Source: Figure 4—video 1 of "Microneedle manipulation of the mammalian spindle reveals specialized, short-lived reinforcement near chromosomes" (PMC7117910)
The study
The authors put a fine glass microneedle into living PtK2 cells (rat kangaroo kidney epithelial cells) at metaphase and pull on single kinetochore-fibres (k-fibres), the microtubule bundles that connect chromosomes to the spindle, to test how these fibres are held in the spindle. They also repeat the pulls after molecular perturbations.

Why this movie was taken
It is the pull on a cell depleted by RNAi of PRC1, a protein that crosslinks microtubules (label 'PRC1 RNAi'), for comparison with the same pull in unperturbed cells. Grey is GFP-tubulin, which marks microtubules; chromosomes are not labelled. The white circle marks the microneedle position (its tip is coated with Alexa-647 dye). The needle is placed next to an outer k-fibre and moved outward, roughly perpendicular to the pole-to-pole axis, over about 60 s. Single panel, spinning disk confocal, maximum intensity projection, one frame about every 7 s. The clock is in min:sec and the pull starts at 00:00; the last frame reads 00:63, meaning 63 s. Scale bar 5 µm.

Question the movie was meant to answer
When an outer k-fibre is pulled in a cell depleted of PRC1, what shape does it take along its length, and how does the rest of the spindle respond?

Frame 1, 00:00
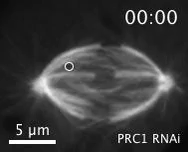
This metaphase spindle is a bipolar microtubule machine whose k-fibres each run from a pole to a kinetochore. GFP-tubulin shows two bright poles about 13 µm apart, with k-fibres ending in blunt tips either side of the equator; the gaps between facing tips are where the unlabelled chromosomes and their sister kinetochores should sit. Sister k-fibres pull on each other through the centromere, while motors and crosslinkers tie them to the surrounding non-kinetochore microtubules. In other work, PRC1 sits in antiparallel bridging fibres that run alongside sister k-fibres and span the gap between them (PMC4728446). Such lateral links could hold a k-fibre's orientation near its kinetochore when force arrives from the side.

The needle now tests that idea with PRC1 depleted. A fibre anchored along its side should keep its angle near the kinetochore, and so must curve back the other way between needle and kinetochore, as pulled k-fibres in unperturbed PtK2 cells do (PMC9642996). A fibre held only at its ends should bow in one direction or pivot.

Before load, the spindle is intact: the outer k-fibres arch smoothly from both poles, so PRC1 depletion has not abolished bipolarity or this curvature. Faint microtubules still cross the equatorial gaps, so some bridging material probably remains, though tubulin signal cannot show whether it is crosslinked. The needle sits just inside an outer k-fibre, roughly midway between pole and kinetochore end, and the fibre shows no local kink yet.

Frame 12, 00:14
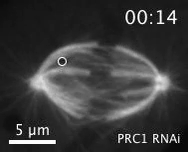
The outer k-fibre is beginning to bend under load, and the bend is spread along its length. Beside the needle the fibre bows farther outward, while its kinetochore-side half flattens until it runs nearly parallel to the pole-to-pole axis. There is no sharp turn near the kinetochore yet, but the deflection is still too small to tell weak lateral anchorage from simple early bending.

The neighbouring inner k-fibre also changes from nearly straight to gently arched, peaking beneath the needle. Force is probably reaching it through shared microtubule connections or cytoplasm dragged by the needle, so some coupling seems to survive PRC1 depletion.

Both poles, the bent fibre's tip and its sister's tip shift about 0.3–0.5 µm in the same direction, along the spindle axis, with little change in spindle length. The spindle therefore moves largely as one unit, either dragged by the needle, which also moves that way, or through cell drift. The sister fibre keeps its arch and the gap between them does not widen, so there is no sign that the sisters are being pulled apart.

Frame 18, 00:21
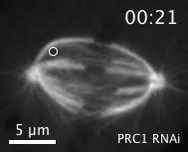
The spindle is now yielding to the pull by rotating as well as by bending. The pole attached to the loaded k-fibre moves about 1 µm, mostly in the pull direction, while the far pole shifts only about half as much, mainly along the spindle axis. Spindle length stays near 13 µm, so the two halves remain mechanically joined, and force probably reaches the near pole through the k-fibre's minus-end anchorage.

The k-fibre rises more steeply from that pole and turns most strongly beside the needle. Its kinetochore-side half stays almost straight and parallel to the tilting axis, with no reverse bend near the tip. That suits weak lateral anchorage there, but rotation relieves some load, so the test is not yet decisive.

The sisters' tips move together with their gap unchanged at about 2 µm, and faint microtubules still span it. The inner k-fibre and those on the opposite side also move in the pull direction, as expected for a coupled body, though cell drift may contribute.

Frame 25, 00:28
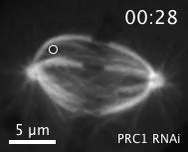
The loaded k-fibre is now taking up the pull mainly by bending, because rotation of the spindle has almost paused. The poles shift only about 0.1–0.2 µm together, with axis tilt and spindle length nearly unchanged, while the fibre's crest rises about 0.3 µm. Its kinetochore-side half, earlier nearly parallel to the axis, now slopes inward to the tip by a few degrees, so the fibre forms one rounded arch with no reverse bend. This suits a fibre whose ends are held while its orientation near the kinetochore is free to turn, as expected if PRC1-dependent lateral links are missing; without the unperturbed pull, that cause remains an inference.

The end attachment still holds: the sisters' tips stay about 2 µm apart, faint microtubules cross the gap, and the sister fibre keeps its arch.

The inner k-fibre bends more sharply beneath the needle, so local coupling persists, through remaining crosslinks or dragged cytoplasm.

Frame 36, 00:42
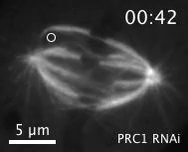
The loaded k-fibre has bent tightly around the needle while the spindle resumes turning, so the earlier pause was temporary. Most of the motion comes late in this interval: the near pole moves about 1.2 µm in the pull direction, nearly as far as the needle, while the far pole moves only about 0.5 µm. That fits load still reaching the near pole through the fibre. The two halves stay joined, but pole-to-pole distance drops from about 12.8 to 12.4 µm, through compression or a tilt out of the image plane.

The fibre's pole-side segment fades abruptly after 00:35, leaving only a very faint band toward the pole. The near pole and the rest of its half-spindle dim in the same step, much more than the far half, so a shift out of focus is the likelier reading; a break cannot be excluded. A bridging segment would keep the fibre's length near 8 µm, so the geometry does not require a break.

The kinetochore-side half slopes gently inward, about 7° to the spindle axis at its end as at 00:28, without a reverse bend despite strong curvature at the needle. This strengthens the case for weak lateral anchorage there. Sister tips remain about 2 µm apart with faint microtubules between them, so the kinetochore-end connection holds.

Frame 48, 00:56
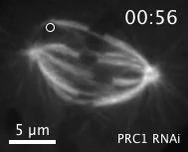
The loaded spindle holds almost still to 00:49, then turns again when the needle makes its larger step. The near pole moves about 0.7 µm in the pull direction, the far pole only about 0.2 µm, and pole-to-pole distance stays near 12.5 µm, so the spindle again partly yields by pivoting as a connected body.

The k-fibre's crest rises about 0.7 µm but its tip only about 0.4 µm. Most of its steeper inward slope is the added tilt of the axis: the last 1.5 µm keeps about the same angle to the axis (5–7°), while the stretch nearer the needle straightens toward it. There is still no reverse bend. Fibre, faint bridging microtubules and sister fibre follow one outward-bowed path, as expected if the fibre had pivoted where PRC1 crosslinks would probably resist. The sisters' gap stays about 1.9 µm.

The inner k-fibre bends more sharply, from roughly 30° to 40°, although the needle is moving away from it. Its pole end and crest rise while its tip lags, so it is probably being bent between a moving pole and a chromosome that holds its tip, rather than pushed by the needle.

The near pole brightens at 00:49 and dims again with the next step, which favours focus over microtubule loss. A faint band still runs from the bend at the needle toward the pole, so the pole-side attachment probably survives.

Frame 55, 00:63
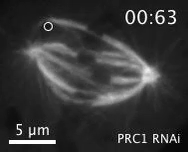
The loaded spindle has almost settled: over these last 7 s the needle advances only about 0.25 µm, and poles, k-fibre tips and inner fibres shift by roughly 0.1–0.2 µm, with little further tilt. Pole-to-pole distance is now about 12.4 µm, some 0.5 µm less than at the start.

The k-fibre keeps its shape. It curves tightly around the needle, then slopes toward its kinetochore at about the same angle as before, with no reverse bend. The sisters' gap stays near 1.9 µm, so the end-on connection has probably held throughout. The microtubules crossing that gap look fainter than at 00:56 but about as bright as at 00:42, so this is no lasting loss. The sister fibre has straightened gradually since the start, perhaps because tension is being passed along this line.

So in this PRC1-depleted cell the fibre pivoted near its kinetochore early in the pull, by about 15° relative to the spindle axis up to 00:28, and held that angle while the spindle went on rotating as a connected body. Missing PRC1 crosslinks would probably explain the lost lateral resistance, since unperturbed k-fibres are restrained from pivoting there by PRC1 (PMC9642996). The near pole and pole-side segment remain dim, but a faint band still joins them to the bend, so detachment is possible rather than likely.

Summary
This metaphase spindle carries force through k-fibres attached to poles and kinetochores, with other microtubules linking its halves. At 00:00 it is bipolar and about 13 µm long despite PRC1 depletion, its outer k-fibres smoothly arched. By 00:21 the loaded k-fibre bends beside the needle, its kinetochore-side half runs parallel to the spindle axis, and the near pole is moving with the pull. By 00:28 that half slopes inward, making one rounded arch. Rotation pauses then, resumes by 00:42 and continues in steps to 00:56. By 00:63 the spindle has turned about 12–13°: the near pole has moved about 3.5 µm in the pull direction and the far pole less than 1 µm, while the far pole has also shifted about 1.6 µm along the axis, toward the loaded half. The sisters' tips stay about 2 µm apart, so their end-on connections probably hold. The k-fibre's pole-side segment fades with its whole half-spindle, leaving a faint band. The spindle thus stays connected end to end while the k-fibre's orientation near its kinetochore changes.

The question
The k-fibre bends in one direction, tightly at the needle, and runs to its kinetochore without reverse curvature. Its end segment turns about 15° relative to the spindle axis, nearly all by 00:28, then keeps that angle, so it pivots where lateral anchorage would be expected to hold it. The rest of the spindle follows as a connected body, mainly rotating toward the pull, with about 0.5 µm less pole-to-pole distance and no sister separation. In the study's unperturbed pull, after similar needle travel, the k-fibre curves back near the chromosome and continues straight through the spindle centre; that spindle also rotates (about 20° by its end) and shortens. The shape near the kinetochore is therefore what differs, not the rotation. Follow-up work attributes that restraint to PRC1 (PMC9642996). This movie fits that, but it is one cell, its pole-side shape is poorly seen late, and relief of load by rotation or detachment could also reduce a reverse bend.

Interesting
1. The line joining the loaded sisters' tips turns roughly 11° more than the spindle axis, nearly all by 00:42, so the chromosome probably swivels with its k-fibre. Moderately sure. Labelled kinetochores and chromosomes, pulled with and without PRC1, would test whether PRC1 resists this swivel.

2. The inner k-fibre bends more sharply at 00:56 and 00:63, though the needle is now about 2 µm from its crest. The moving pole may be bending it against a chromosome that lags, or remaining crosslinks may hold it. The bend is clear, its cause a guess. Holding or removing the needle and timing recovery, with other crosslinkers such as NuMA or Eg5 perturbed, would separate these.

3. The pole-side segment fades abruptly between 00:35 and 00:42, as the near half-spindle dims and the spindle appears shorter. A tilt out of focus is likelier, because the near pole partly brightens again at 00:49 and a faint band persists; the k-fibre may still have broken or left the pole. Moderately unsure. Fast z-stacks and a photomarked segment, with a pole marker, would decide.

